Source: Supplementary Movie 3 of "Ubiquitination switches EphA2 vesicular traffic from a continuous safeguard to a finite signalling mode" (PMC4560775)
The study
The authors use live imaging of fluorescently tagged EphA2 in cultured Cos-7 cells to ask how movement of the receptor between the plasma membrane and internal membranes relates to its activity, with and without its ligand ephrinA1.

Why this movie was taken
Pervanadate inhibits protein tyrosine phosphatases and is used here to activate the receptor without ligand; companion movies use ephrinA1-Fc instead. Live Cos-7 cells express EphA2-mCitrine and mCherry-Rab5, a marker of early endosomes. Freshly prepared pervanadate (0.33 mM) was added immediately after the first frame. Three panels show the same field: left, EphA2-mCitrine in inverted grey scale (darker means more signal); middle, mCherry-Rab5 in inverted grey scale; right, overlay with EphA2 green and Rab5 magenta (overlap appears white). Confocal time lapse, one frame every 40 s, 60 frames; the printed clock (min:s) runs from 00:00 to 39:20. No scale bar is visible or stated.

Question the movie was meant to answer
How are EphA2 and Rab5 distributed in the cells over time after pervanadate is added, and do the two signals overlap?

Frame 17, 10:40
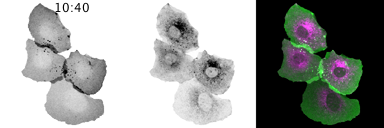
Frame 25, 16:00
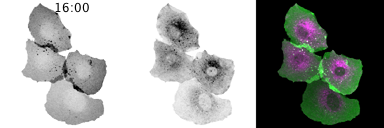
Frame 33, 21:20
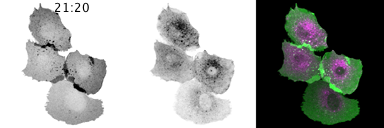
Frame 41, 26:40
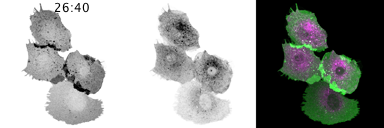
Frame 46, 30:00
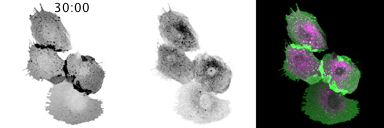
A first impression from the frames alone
The right-hand cell's nuclear zone shrinks and rounds around one fixed Rab5-channel spot before that cell's margin retracts. Frames: the Rab5-excluding nuclear zone is a broad oval at the start. Between about frames 17 and 31 it becomes a smaller, rounder, darker disc, then stays that size through about frame 46. A single mCherry spot stays near its centre throughout. Most of the change comes before this cell's free margin withdraws at about 24:00 (frame 37). The left cell's nuclear zone blurs and returns as a small eccentric spot from about frame 36. The lowest cell's nucleus stays large and sharply outlined, which argues against one focal shift for the whole field. Inference: the nucleus may be compressed or lifted by early perinuclear contraction, or cytoplasm and endosomes may be creeping over and under it, so that an internal force change precedes edge collapse. The fixed spot could be an endosome trapped in a nuclear groove, or nucleolar mCherry. An optical section through a rising nucleus is the main alternative.

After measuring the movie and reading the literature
Nuclei narrow before pervanadate-treated cells pull back
After pervanadate is added, the outline of the nucleus in one monkey cell narrows by roughly a quarter to a third, seen in a single optical slice, while that cell's free edge still stands still; the nuclei of its three neighbours narrow too, so the event is not peculiar to that cell.

What this movie cannot show comes first. It is one optical plane, without a DNA or envelope marker, without a vehicle control and without a second pervanadate recording. Nuclear height, volume and cause are untested.

A spread cell keeps its nucleus flat, and on trypsin detachment the nucleus rounds and its projected area falls with that of the cell. The first reader noticed something similar, but earlier than expected, in one pervanadate-treated Cos-7 cell.

That core observation holds. In the right-hand cell the Rab5-excluding nuclear zone falls from 108 px2 at frames 9-12 to 70 at frames 34-36 and 63 at 44-48, against noise of 1.6 px2. Starting from frames 1-2, at 98 px2, the loss by frames 34-36 is 29% and not 35%. Sustained decline starts at frame 15. The free margin first moves at frame 38, whichever of three thresholds is used. The nucleus therefore leads by about 15 minutes in this cell.

It is not peculiar to this cell. By frames 31-35, 4 of 4 nuclei have narrowed, to 0.65, 0.82, 0.73 and 0.78 of baseline. The lowest cell, offered as a fixed reference, is among them. A clear lead over the margin is seen in 1 of 4. The top and lowest cells are weakly consistent: the top nucleus partly recovers, and the lowest changes by only about 10% by the first method. The left cell was not tested.

In two ephrinA1-Fc movies, 0 of 5 nuclei show lasting shrinkage, although one dips to 0.87 for a time and EphA2 footprints fall by 14-20%.

Focus is the strongest rival. Frames 2-8 show a shared contrast loss that ends abruptly at frame 9, so the plane did move. At the lowest cut-off that shift alone reduced the outline by up to half; at the higher cut-offs the change was about 10% or less. The later narrowing keeps its contrast and edge sharpness in the right cell, and neighbours differ in amount. Those facts weaken a rigid drift but cannot exclude nuclei rising through the section.

The central spot follows a diagonal streak in frames 2-5 and then moves with the nucleus. A fold holding Rab5 signal is plausible and unproven.

The source paper cites this movie for little EphA2 entry into early endosomes; neither the passages read nor Supplementary Fig. 5 measures nuclei.

I put early nuclear rounding at about 55% and lifting or sectioning at about 35%. Nuclear rounding with loss of spreading is known. The order, nucleus first, is what may be new, and it rests on one cell.

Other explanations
(a) Nuclei lifted through, or focus drifting against, a fixed section, with little true shape change (about 35%). For: all 4 nuclei narrow together, as a common drift would give, and z clearly moved at frames 2-9. Against: the amounts differ at the same frames (medians 0.65 to 0.82) and contrast is kept in the right and lowest cells. Unequal nuclear heights could still give unequal amounts, so drift is weakened, not excluded. Per-cell lifting merges with rounding.
(b) Cytoplasm and endosomes spreading over or under the nucleus (about 7%). Against in the right cell: the interior does not fill in. In the top cell contrast does fall (0.33 to 0.15-0.19), so it may contribute there.
(c) True volume loss or oxidant toxicity as sole cause (about 3%). Not testable.
(d) Display scaling, bleaching, saturation: rejected for frames 9-37 (relative thresholds; stable mean intensity).
Spot rivals: nucleolar mCherry (about 25%; against: early streak, later brightening); endosome above or below the nucleus (about 30%; against: fixed relative to the nucleus for about 20 min).

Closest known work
Nearest, PMC4177564 (opened): in mesenchymal stem cells cell area and nuclear projected area fall together during trypsin detachment, the nucleus rounds within minutes without measurable volume change, and in some cells cell shrinkage comes first. Same: nuclear narrowing with loss of spreading. Left as new: the opposite order, under pervanadate, clear in 1 cell.
PMC13650492 (opened): trypsin or latrunculin reduces nuclear cross-section, raises height and makes envelope wrinkles, including narrowing without trypsin; no Rab5, no pervanadate.
PMC8730821 (opened): attributes trypsin-induced nuclear rounding to the retracting boundary; here the free boundary had not moved.
PMC10165398 (opened): ROCK-dependent interphase rounding with retraction fibres; no nuclear timing in the passages read.
PMC2934852 (abstract opening only): pervanadate moves phosphorylated FAK to ruffles.
PMC11189978 (abstract opening only): RAB5-positive nuclear-associated endosomes and envelope invagination in a fly disease model.

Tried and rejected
A first outline run with misplaced seeds was meaningless for the top and left cells. The half-maximum method was too noisy on the ephrin movies, so a contour finder was used on all movies and repeated over 8 settings. A margin threshold of 50 failed for the dim lowest cell and was ignored. Cytoplasmic infill and display scaling do not explain the right cell; field-wide drift is weakened, not excluded. Searches on pervanadate or vanadate with nuclear shape or size found no direct report; that is weak evidence of absence.

